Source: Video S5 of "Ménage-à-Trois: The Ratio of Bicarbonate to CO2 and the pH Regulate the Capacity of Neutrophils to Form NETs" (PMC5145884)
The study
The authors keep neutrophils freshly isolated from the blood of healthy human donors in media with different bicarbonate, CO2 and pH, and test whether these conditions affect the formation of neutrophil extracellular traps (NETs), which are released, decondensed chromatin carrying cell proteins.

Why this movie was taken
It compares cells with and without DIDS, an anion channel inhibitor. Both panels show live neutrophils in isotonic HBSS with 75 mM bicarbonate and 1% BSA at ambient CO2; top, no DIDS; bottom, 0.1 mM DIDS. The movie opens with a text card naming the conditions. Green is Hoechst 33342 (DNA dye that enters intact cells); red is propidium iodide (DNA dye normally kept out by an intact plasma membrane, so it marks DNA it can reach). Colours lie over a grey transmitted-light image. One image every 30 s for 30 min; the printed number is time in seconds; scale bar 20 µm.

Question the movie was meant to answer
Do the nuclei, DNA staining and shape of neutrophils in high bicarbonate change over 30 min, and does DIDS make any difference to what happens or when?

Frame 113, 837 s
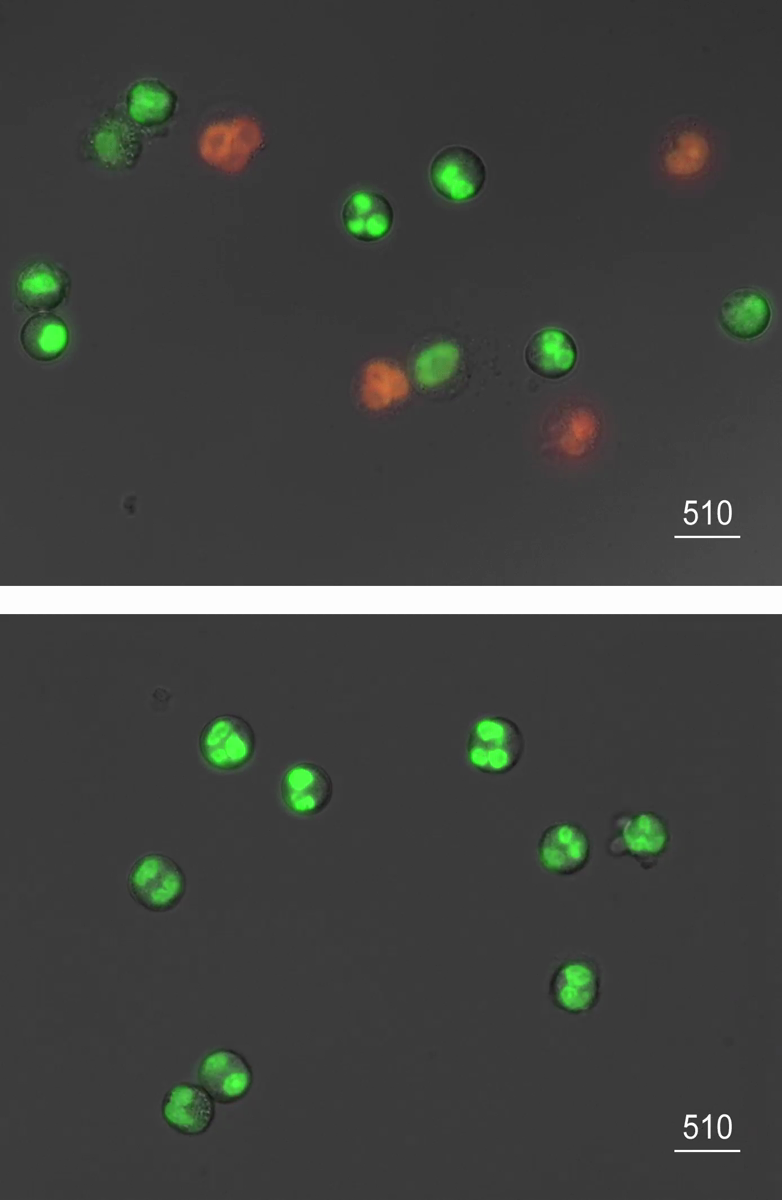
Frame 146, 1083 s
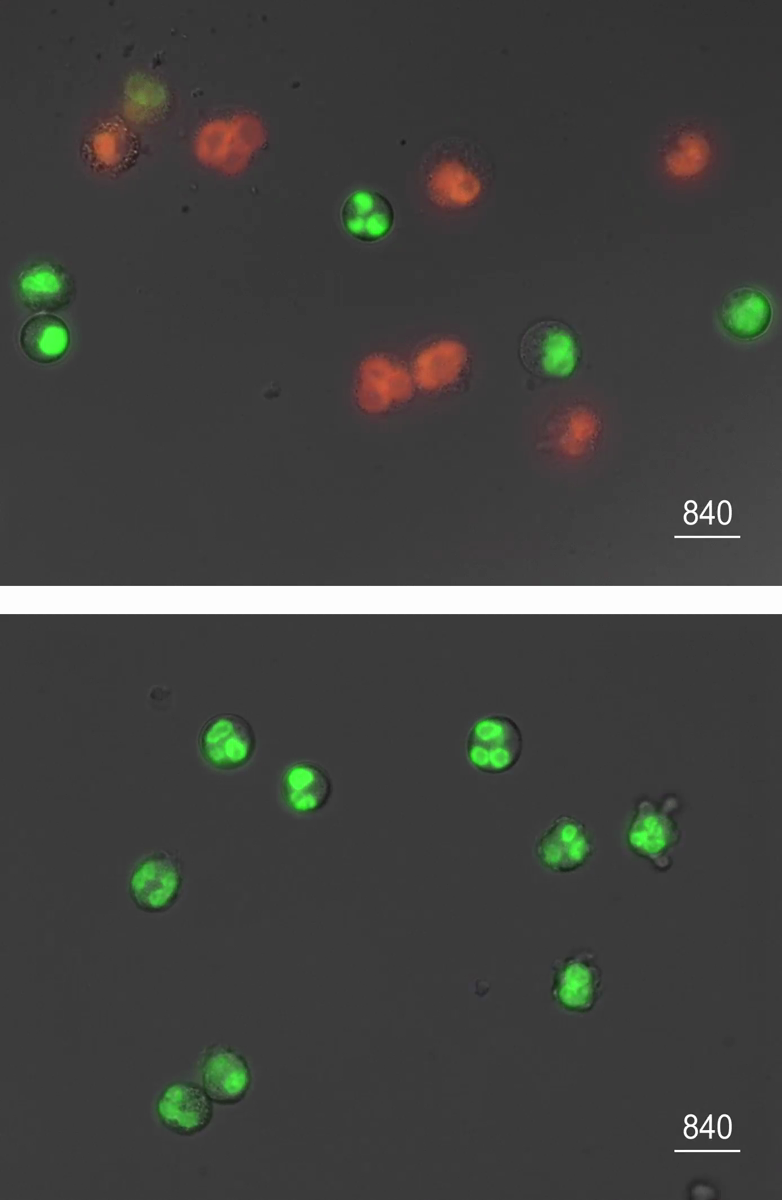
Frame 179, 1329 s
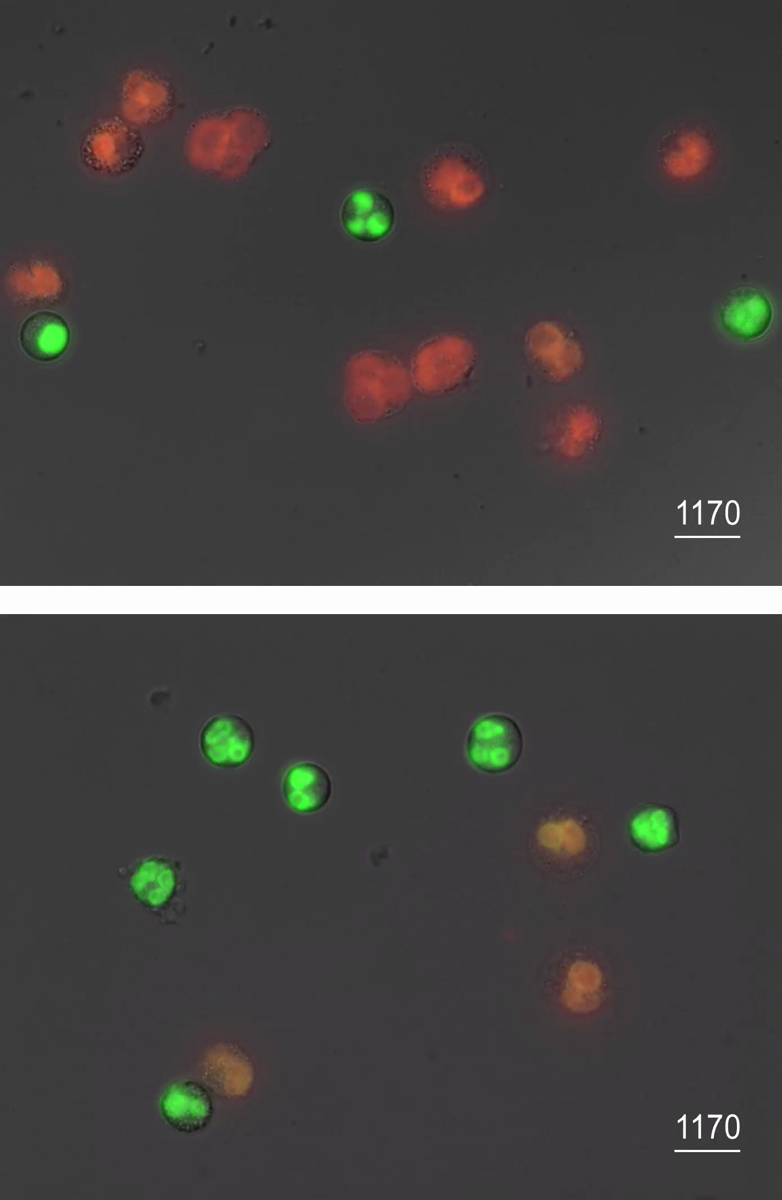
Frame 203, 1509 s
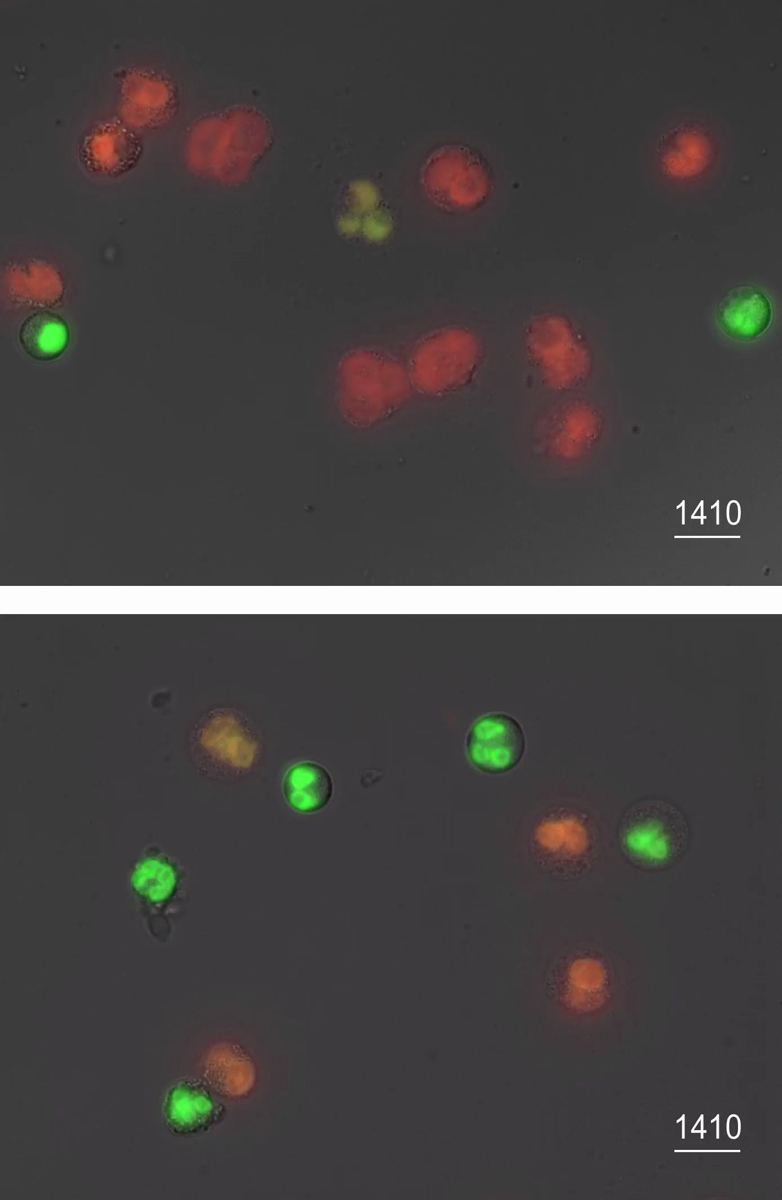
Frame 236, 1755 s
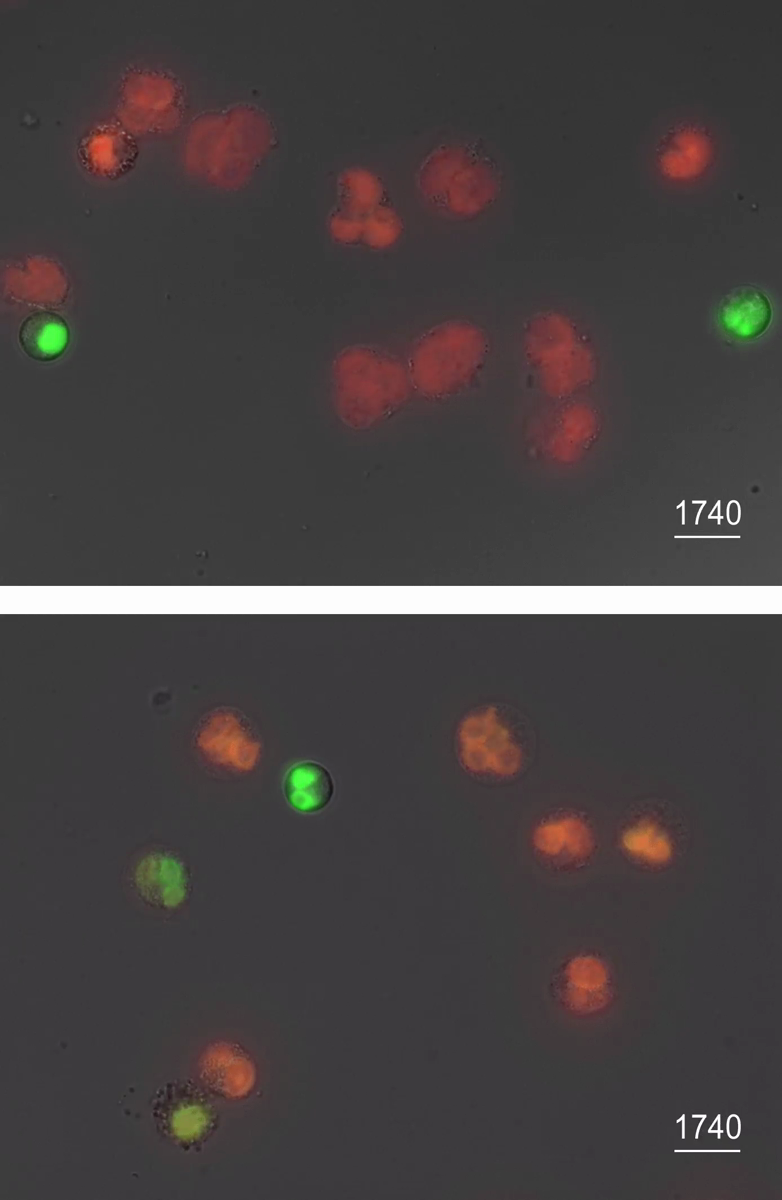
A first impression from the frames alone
DIDS moves the time of lysis but leaves post-lysis chromatin swelling unchanged. Seen: the first propidium iodide entry is at 240 s without DIDS and 990 s with it, yet eight of nine DIDS cells are permeable by 1740 s and nuclear widths five minutes after lysis overlap. Inference: the DIDS-sensitive step lies upstream of membrane failure, such as bicarbonate or chloride transport and volume control, while chromatin swelling afterwards is a DIDS-independent result of ion and water access. Albumin binding and covalent reactivity of DIDS are alternatives to specific transporter block.

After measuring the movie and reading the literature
DIDS delays neutrophil rupture; unchanged swelling is unproven
In one field per condition, an anion-transport blocker postponed the bursting of white blood cells in high bicarbonate (by about 16 minutes 10 of 13 untreated and 0 of 9 treated cells had burst), but whether their DNA then swells normally cannot be told from so few cells.

First, what is missing. There is one field per condition and no independent repeat: Video S1 is the same film as the upper panel. The decisive test, DIDS given after membrane opening, cannot be run. A log-rank test over the full 30 minutes does not separate the panels (p = 0.12), because two untreated cells never open and the totals converge, 11 of 13 against 8 of 9.

Even so, the early delay is plain. By 990 s, 10 of 13 untreated and 0 of 9 DIDS cells had admitted propidium iodide; median onset is 600 against 1440 s (rank p = 0.013). Collapse of the Hoechst signal, measured without the red channel, gives the same shift (630 against 1500 s, p = 0.013), so it is not a red-channel effect. The authors' plate assay agrees in direction (n = 3). DIDS postpones opening in these cells; it does not prevent it.

The second half of the reader's claim, that later chromatin swelling is unchanged, is not shown. At five minutes nuclear size overlaps: 0.83-2.51-fold in 11 untreated, 1.09-1.87-fold in 6 DIDS cells. Six cells cannot show equality, and untreated nuclei mostly keep growing well beyond five minutes. The three DIDS cells that can be followed for ten minutes gained -139, -78 and +65 pixels after the first minute; 7 of 10 untreated cells gained 239-988 (p = 0.028, uncorrected). Yet total size then does not differ significantly (p = 0.22; fixed threshold p = 0.37), nor does gain at 750 s (p = 0.16). So the movie leans weakly against 'unchanged' and settles nothing.

Shape history may matter. Untreated cells that stayed smooth swelled more by five minutes than uneven or blebbing ones (6 against 4 cells, p = 0.019, scored by eye and unblinded). An automatic circularity measure agrees in untreated cells at five minutes (rho 0.71) but not in DIDS cells, the pooled set, or at ten minutes. It is therefore a partial explanation at best. Leftover Hoechst-channel signal is higher with DIDS, but tint and processing differ and DIDS may fluoresce, so I draw nothing from it.

Seen: later opening. Untested: its cause. pH, calcium and volume were not measured with DIDS here; the paper's pH and calcium curves lack DIDS. The authors already state the delay and the anion-transport idea. The nearest other paper describes an inhibitable phase followed by passive swelling in PMA-stimulated cells, with swelling before rupture. What is left as new is only the inconclusive swelling comparison.

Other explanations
1. DIDS also limits late chromatin expansion. For: low late gain in B3, B6, B7. Against: total area p = 0.22; fixed-threshold area p = 0.37; B2 reached 1.87-fold at +300 s; untreated T1, T4, T11 stay compact too. Test needed: DIDS added after opening, long follow-up; cannot be run here. About 30%.
2. Shape history sets swelling and differs between the panels' early lysers. For: by-eye classes in untreated cells, p = 0.019; circularity rho = 0.71 at +300 s. Against: scoring unblinded; circularity does not predict swelling in DIDS cells, in the pooled set or at +600 s; T6 was uneven yet reached 2.42-fold; B0 smooth yet 1.37. About 40%.
3. Field, donor, start-time or focus differences between two single recordings; the legend names no vehicle for the upper panel. For: no replicate. Against, for timing: Figure 9A agrees in direction. About 10% for timing; part of the remaining 30% for late swelling.
4. Dye or DIDS interference (DIDS reacts with protein and can fluoresce in a Hoechst-type channel: established knowledge). For: higher leftover green, purple background. Against, for timing: Hoechst collapse alone gives the same delay and transmitted-light contrast fades with it. About 5% for timing.
5. Albumin binding of DIDS would weaken the effect, not cause it; covalent off-target action could cause it. Neither is testable here.

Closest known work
Nearest: PMC5145884 (opened, source): same DIDS delay and proposed anion route; no post-lysis size at matched time. PMC6138659, Neubert 2018 (opened): PMA NETosis has an active, inhibitor-sensitive phase, then passive entropic chromatin swelling with a point of no return. Same order of ideas; differs in that swelling there comes before and causes rupture, while much of the expansion here follows PI entry; no hit for DIDS or bicarbonate. PMC5816902 (opened for terms): raising pH, also with bicarbonate, increases NETosis; no hit for DIDS or swelling. PMC3418225 (opened for terms): NETs in chloride-free medium; no hit for DIDS. PMC5767187 and PMC5329032 (abstract openings only): pH and NETosis. Left as new: only the matched-time swelling comparison, which is inconclusive.

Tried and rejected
Video S1 as a repeat: same recording. Absolute red or green as dye uptake: panels differ in tint and processing. Cell age as cause of less swelling: in untreated cells onset does not predict less growth (rho 0.20-0.31, p 0.36-0.56). Shape history as full explanation: automatic circularity fails outside untreated cells at +300 s. Log-rank as support for the delay: failed, p = 0.12. Searches found no report of DIDS and post-lysis swelling, but they match titles and abstracts only.

